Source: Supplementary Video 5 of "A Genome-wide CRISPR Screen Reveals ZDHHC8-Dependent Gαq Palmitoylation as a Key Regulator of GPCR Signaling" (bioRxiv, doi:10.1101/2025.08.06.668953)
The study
The authors use cultured Drosophila S2R+ cells that stably express the adipokinetic hormone receptor (AkhR), a Gαq-coupled receptor, and look for genes that this signalling needs. They first describe how the cells respond to the peptide ligand AKH.

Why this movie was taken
It appears to belong to the basic description of the AkhR cells, as live imaging of the actin cytoskeleton. Green is most likely a cell-permeant live F-actin probe (CellMask), filmed by spinning-disk confocal; brighter green means more labelled F-actin. The treatment is probably AKH peptide (10 µg/mL in the methods), with a DMSO-treated movie as its control. The file's caption is only its number, the text does not cite Video 5, and its video numbering is inconsistent, so the marker and treatment are inferred. Single panel, 10 frames, with no clock, scale bar or label visible in the frames supplied. The frame interval, the moment of peptide addition and the scale are not given.

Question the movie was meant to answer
Does the F-actin organisation or the shape of AkhR-expressing cells change over time after treatment, and if so, how and where?

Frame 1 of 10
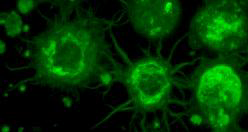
These cultured Drosophila S2R+ cells carry stably expressed AkhR, so a fat-body hormone receptor is placed in a cell whose actin is easy to watch. In other work, AKH binding activates Gαq, which drives phospholipase Cβ to make IP3 and diacylglycerol, releasing calcium and activating PKC; Gαq can also engage RhoGEFs, and Rho then promotes actin assembly and myosin contraction. The movie asks whether the receptor's activation reshapes F-actin or the cells, presumably after AKH.

The cells start in differing states. Two have a thick, uneven ring of probable F-actin around a dimmer centre, likely the nuclear region, surrounded by a faint, thin margin. Fine, partly branched processes radiate from both and reach toward neighbours. They could be filopodia exploring outward or retraction fibres left by a shrinking edge; one frame cannot tell. The other cells look rounder: one is dim with a few patches, one has central clusters, and one is packed with signal across a dome-like body. Part of that variety may reflect the height of the optical section. Small round bodies between cells are probably blebs or fragments.

Because the time of addition is unknown, this need not be an unstimulated baseline. If the probe labels membrane instead, the rings could be internal membranes.

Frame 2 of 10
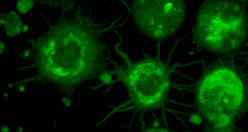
The cells are pulling in their edges while the inner F-actin mostly stays in place. The rings in the two spread cells keep their position and shape, so the change is mainly at the periphery. It is not confined to one side of the field: the left, central and two right-hand cells all narrow their faint surrounding margins, losing roughly 12 to 25% of their footprint after allowing for overall dimming and gaining almost nothing elsewhere, and the two on the right are left with clearer gaps and rounder outlines. Thin lamellae are therefore probably withdrawing. Contraction driven by Rho and myosin downstream of Gαq could do this, but so could spontaneous edge turnover, and a small focus shift could also dim thin margins.

The central cell's processes are mobile. The thick one pointing toward the left neighbour goes from nearly straight to kinked, as if it lost tension, perhaps because its far end let go. One reaching toward the upper right neighbour now ends short of it, and another has a sharply bent tip. These are therefore not all fixed, taut fibres, though filopodia and loosened retraction fibres both remain possible.

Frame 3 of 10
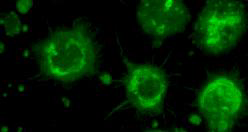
The cells draw in sharply and lose most of their long processes, and this happens across the field. Just outside the central cell's body, about a dozen processes fall to a handful, mainly two on its left side, the lower one shorter. The left cell also loses its long ones and keeps a short fringe. Footprints shrink in the same step, by about a quarter in the left and lower right cells and a sixth in the central one, with almost no new area gained, so this is retraction rather than an exchange of processes for sheets. Small bodies between the cells stay about as sharp and only slightly dimmer, so a focus shift is a weaker explanation, though it could still hide thin processes near the substrate.

The central cell does not simply round up: its outline becomes angular, with a faint margin left at the corners. The process at its upper left now runs straight from a widened base, so the earlier kink was not lasting slack. Such corners probably mark places where the edge is still held while the rest withdraws, as contraction against uneven adhesion would produce, though neither myosin nor adhesions are labelled.

Inner rings persist, with only modest rearrangement, although the left cell's now gapes at its upper side. The lower right cell's bright dome contracts toward its lower extension. Shared timing fits a common stimulus, but AKH remains unproven.

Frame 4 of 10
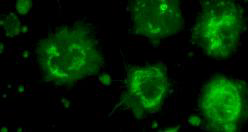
The cells stop shrinking and push out broad, sheet-like protrusions. The left cell extends a wide, dim, ragged-edged margin, furthest on its right side, that nearly reaches the small body beside it. The central cell extends a lobe from its lower left, beside the base of the remaining process there, while its upper-left process thins and loses its broad base. In these two cells new area outweighs lost area, raising the footprint by about 6%, the first net gain and far less than the preceding loss. Sheets thus follow retraction, and continued whole-cell contraction no longer explains the edge by itself. In other work, S2R+ cells make lamellipodia all around their margin, rich in Arp2/3-dependent components (PMC6602326), usually downstream of Rac and SCAR. Trio carries separate exchange modules for Rac and RhoA (PMC9372627), so it could link Gαq to either; that is a guess here.

Inner structure is no longer stable: the left cell's ring opens into two separate arcs, and the lower right cell's sharp rim blurs into a more even signal as its last fine processes disappear. Its densest F-actin also keeps moving away from the upper cap. Inner F-actin may be disassembling and supplying the edge, though changes in cell height could also alter the section. The small bodies stay put, so these are not field-wide shifts.

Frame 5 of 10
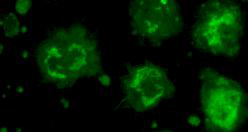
The cells keep exchanging one lobe for another, and the lower right cell now joins in clearly. It was nearly round, and it now spreads a dim sheet from its upper left side while its dense F-actin sits lower in the body, so a thin margin separates the two. Its footprint barely changes, so protrusion there is nearly balanced by withdrawal elsewhere. Probably branched actin assembly pushes this lamella out on one side as the cortex there loosens or contracts away; a pressure-driven bleb is less likely given the broad, angular shape, but is not excluded.

The central cell loses its long upper-left process, shortens the lower one and withdraws the tip of its lower-left lobe, while a new dim lobe grows on its right; overall it loses more edge than it gains. The upper right cell bulges at its lower right. Each cell thus picks its own direction, which fits local Rac-type protrusion, perhaps under a uniform stimulus, rather than a response to a gradient.

The left cell's two arcs and wide margin persist, and the margin's corner now meets the small body, so its ring opening was not a flicker. Spontaneous spreading still cannot be excluded without the control.

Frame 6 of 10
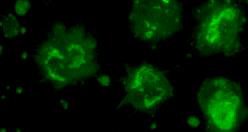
The cells keep reshaping their sheets, and several lobes prove short-lived. The lower right cell withdraws the corner it had pushed out and now has a smooth, domed margin, with a dim zone between a faint rim and the dense F-actin lower in the body. It loses about a tenth of its footprint, so the dome is the retracted remainder of the sheet rather than an expanding bleb. Its densest F-actin, which capped the upper side at the start, has by now crossed about half the visible cell to the lower side. Directed cortical flow or contraction could carry it there; tilting of a thick cell is an alternative.

The left cell's margin divides into separate lobes with a notch between them, and its right side pulls back from the small body. Probably protrusion and retraction alternate along one edge, as local Rac and Rho activity might produce. The central cell flattens its right lobe into an angular edge with short spikes, and its lower-left process gains a broader base, so the loss of fine processes is not one-way.

Inner F-actin also reorganises: the central cell's ring breaks into an upper-left mass and a lower-right arc, the upper right cell's hooked band narrows, and the left cell's right arc becomes more compact. This could be contraction or a change in cell height.

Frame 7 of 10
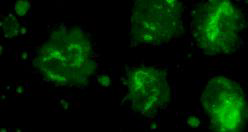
The lower right cell separates further into a dim front and a dense F-actin body. Its dense signal, having already reached the lower side, now moves mainly sideways, away from the emptier flank of the dome, leaving a larger dim zone with a faint rim and a few new puncta. The dome does not grow while its interior empties, so actin is being cleared or pulled to one side rather than the front swelling; the rim is perhaps a thin cortex. A tilt or height change in this thick cell could give a similar picture.

The other cells continue local edge turnover with no common direction. The central cell reduces its lower-left process to a short, forked stub, loses its right-hand point, and extends a dim lobe at its lower edge, so the broader base in the last note did not precede regrowth. Inner F-actin also rearranges: the upper right cell's hooked band straightens, and the left cell's left arc breaks into two separate bars. These bars may be contractile bundles, although S2R+ cells do not form prominent stress fibres (PMC6602326), and nothing here links them clearly to AKH.

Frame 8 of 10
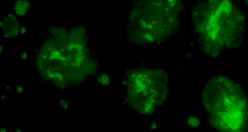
The cells are smoothing their edges while still dividing them into lobes. The central cell loses its lower-left stub and right-hand spikes, and its right side becomes an even curve with a faint, continuous rim. The left cell loses its short left-hand spikes, and the upper middle cell rounds off its lower corners. Probably bundled actin is giving way to a more uniform sheet or cortex edge, extending the earlier trend.

Retraction is also local: the upper right cell gains a notch between two lower lobes, and the left cell's edge draws in between its upper and right lobes, leaving the latter narrowed toward the small body.

The lower right cell's dense F-actin shifts a little further to the side away from the dim dome, which barely changes size. Its persistence, with a thin rim, makes a brief bleb less convincing, though the unknown frame interval prevents excluding one. The central cell's inner F-actin gathers into two denser patches, possibly by contraction. None of this separates AKH response from spontaneous remodelling.

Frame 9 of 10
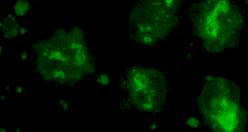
The lower right cell turns its smooth dome into an angular sheet as it shifts slightly toward its central neighbour, with a small net gain in footprint. Its front now has nearly straight sides meeting at corners, one carrying a bright punctum, and a new dim margin spreads beside the dense F-actin on its lower right. A membrane held out by pressure should stay rounded, so this is more probably a lamella pulled taut between local anchor points, though adhesions are not labelled here. The dense F-actin moves back with the cell rather than travelling further to the side.

The smoothing in the last note was also temporary. The left cell pushes out a ragged point at its upper left while its right lobe shortens away from the small body, and the central cell regains faint projections on its left as its right rim becomes less distinct. The upper right cell largely fills its notch, whereas the upper middle cell draws in its lower right side. Inner F-actin patches mostly persist. Protrusion and retraction thus continue side by side, with no shared direction or clear endpoint.

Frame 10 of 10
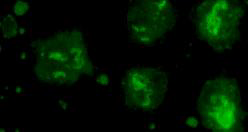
The cells end the movie still exchanging protrusion for retraction, without settling into a fixed shape. The left cell fills the notch between its upper lobes, leaving a nearly straight edge, and re-extends its right lobe as a pointed wedge, reversing the shortening in the last note. Straight sides between corners fit a lamella held at local adhesions, though none are labelled. The central cell fills in among its left-hand projections, evening its outline while losing area elsewhere.

The lower right cell loses the corner with the bright punctum, so any anchor there was short-lived. Its lower-right margin shrinks, leaving a faint spike. The upper right cell draws in its left side and tapers below.

Inner F-actin patches mostly persist. Across the movie, the clearest change is the early loss of long processes and surrounding margin; the sheets that follow reshape the edge without restoring it. After allowing for dimming, the left, central and two right-hand cells end roughly 40 to 47% smaller in labelled footprint than they began, with most of that lost by frame 3. Later remodelling is local and reversible in form, without net migration. That fits Rac- and Rho-type turnover on a contracted cell, but attributing it to AKH needs the addition time and control.

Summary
These S2R+ cells first pull in, then keep remodelling their edges, though only frame order is known, not times. In frame 1, two spread cells have perinuclear-looking rings of probable F-actin, and long, fine processes radiate from them. By frame 3 most processes have gone and footprints have shrunk by about 30 to 36% across the left, central and right-hand cells, with little new area gained. At frame 4 the left and central cells push out broad, dim sheets, a net gain of only about 6%; from then on lobes and notches form and reverse while footprints drift slowly down, ending roughly 40 to 47% below the start. The left cell's inner ring opens into arcs by frame 4 and the central cell's breaks by frame 6. The lower right cell's densest F-actin crosses from its upper cap to its lower side during frames 1–6. No cell migrates away.

In other work, AKH raises calcium activity in fly fat tissue (PMC11696257), and Gαq can reach Rho GTPases through GEFs such as p63RhoGEF (PMC5105084) and Trio (PMC3280986); Trio also has a Rac-selective module (PMC9372627). Rho-driven contraction followed by Rac-driven sheets could give this sequence. That link is my guess: no signalling molecule is imaged here.

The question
The movie answers this partly. Cell shape and probable F-actin organisation clearly change. At the periphery, long processes and margins withdraw (frames 1–3), then lobed sheets form and turn over (frames 4–10) without net spreading. Inside, the rings of the left and central cells become arcs and patches (frames 3–8), and the lower right cell's dense F-actin moves to the opposite side. Total F-actin cannot be judged, because the small bodies also dim by about 40%, suggesting bleaching. They stay about equally sharp, so focus drift alone is unlikely, but loss of thin, dim margins may be partly optical.

Whether AKH causes this is not answered. A sister fluorescence movie (Video 4) shows a round cell whose area stays within about 5% of its average and a ring-shaped neighbour that persists for the same number of frames, and the two transmitted-light movies show one quiet group (Video 2) and one that ruffles strongly (Video 3). These may be control and treated pairs, with this movie the treated one, but the numbering in the text does not match the files. The text reports spreading after 48 h of AKH, which this movie does not show. Addition time, interval and probe remain unconfirmed; handling or light exposure could contribute.

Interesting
First, neighbouring cells withdraw together by frame 3, yet later protrude in independent directions. A shared trigger may set the state while local Rac and Rho activity chooses the site. I am fairly sure of the pattern, unsure of the trigger. Timed AKH addition, vehicle controls, and Gαq or Trio knockdown would test it.

Second, inner rings break up after the retraction, as sheets dominate the edge (frames 4–8). Edge assembly may compete with inner structures for actin monomers, or myosin may collapse the ring. The break-up is moderately certain, though cell height could alter the section. Z-stacks with a myosin marker, and Arp2/3 or ROCK inhibition, would separate these.

Third, the lower right cell moves dense F-actin across about half its visible length, leaving a dim front that is domed in frames 6–8 but angular at frame 9. The dome does not enlarge as it empties, so polarised cortical contraction or flow fits better than a swelling bleb; tilting remains possible. Confidence is low, from one cell. Membrane and myosin markers in 3D would test it.

